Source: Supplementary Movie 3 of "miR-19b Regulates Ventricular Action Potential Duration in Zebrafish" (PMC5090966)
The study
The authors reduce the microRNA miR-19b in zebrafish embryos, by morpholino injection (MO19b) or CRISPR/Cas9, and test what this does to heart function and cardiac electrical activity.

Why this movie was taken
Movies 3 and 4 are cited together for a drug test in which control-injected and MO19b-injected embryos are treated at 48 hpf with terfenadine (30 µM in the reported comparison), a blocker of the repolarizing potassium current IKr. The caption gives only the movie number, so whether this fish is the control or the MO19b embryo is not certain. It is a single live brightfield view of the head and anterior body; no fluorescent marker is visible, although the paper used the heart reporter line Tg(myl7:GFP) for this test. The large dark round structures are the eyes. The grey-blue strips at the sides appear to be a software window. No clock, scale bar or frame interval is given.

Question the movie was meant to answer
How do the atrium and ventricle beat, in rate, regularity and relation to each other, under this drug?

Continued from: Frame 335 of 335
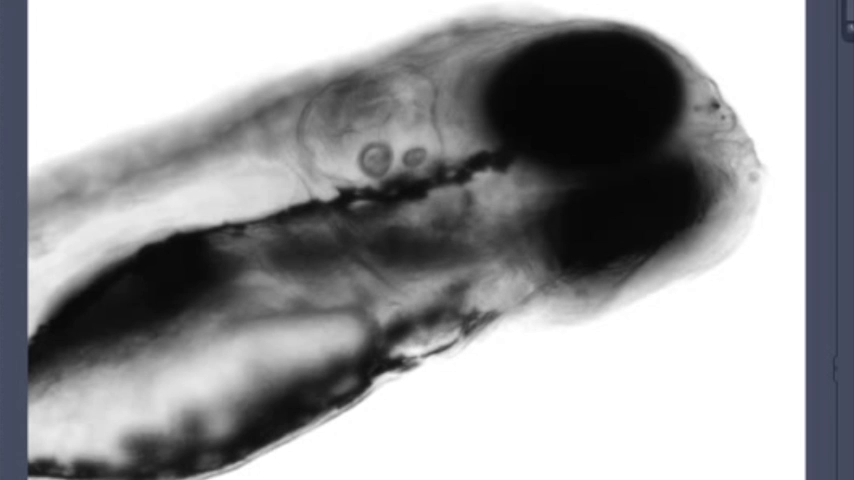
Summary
In this embryo the atrium probably fills with blood over eight or nine frames, empties in about two, and fills a ventricle that then ejects toward the outflow. The impulse presumably starts at the venous inflow and is delayed at the atrioventricular canal, as in other zebrafish hearts (PMC7844309), but electrical activity is not seen here. The atrium empties 24 times, first near frame 14 and last near frame 333, at intervals of 13 to 14 frames (mean 13.9). The ventricle swells as the atrium empties, the round throat patch darkens about four frames after mid-emptying of the atrium, and the ventricle is half emptied at about six. Nothing in this order, delay or ventricular excursion drifts. The head creeps slowly tailward and one eye makes a small turn at frames 26 to 31, neither of which disturbs the beat. The kymograph supplied misses the heart and does not test rhythm.

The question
The movie answers most of it for this fish. Atrium and ventricle beat in strict alternation, one to one: all 23 atrial beats whose answer falls within the movie were followed by a ventricular emptying, with no dropped beat and no alternation of strong and weak beats. Timing is good to about one frame, because some frames repeat. The paired drug-test movie, Movie 4, looks different: its pericardium is swollen, and 9 ventricular beats accompany about 17 atrial ones, a 2:1 pattern, with atrial beats about 18.6 frames apart. If both movies share a frame rate, that atrium is also slower. ERG block by terfenadine is known to slow the zebrafish heart and produce 2:1 block (PMC7844309), so this fish is probably the control embryo and the other the MO19b embryo, which would fit greater sensitivity after miR-19b loss. That assignment is a guess, one fish each is not a test, and without untreated recordings neither movie shows what the drug itself did. Absolute rate cannot be given without a frame interval. Chamber identities are inferred from place and phase.

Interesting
The ventricle is half emptied six frames after the atrium, over two fifths of a cycle, but the outflow patch darkens at about four. Ventricular shortening therefore starts earlier than the narrowing suggests, and part of the lag is probably ejection time, not conduction delay. I am sure of the lag, less so of the split. Voltage and calcium reporters, with and without drug, would separate them.

The ventricle stays narrow until the atrium contracts, then fills within two frames. Atrial contraction seems to do most of the filling, so the time the ventricle stays narrow does not measure its action potential. I am fairly sure of the timing. The gap around the heart, probably pericardial fluid, does not widen over the movie and even narrows slightly, so there is no sign of oedema developing, though oedema takes hours.

The round throat patch darkens at ejection and fades slowly. It is probably the outflow tract; in adult fish the bulbus arteriosus stretches and recoils to smooth flow (PMC8596013), and the slow fade may be an early form of this, or ventricular wall moving through focus. Following labelled red cells and myl7:GFP together would decide.

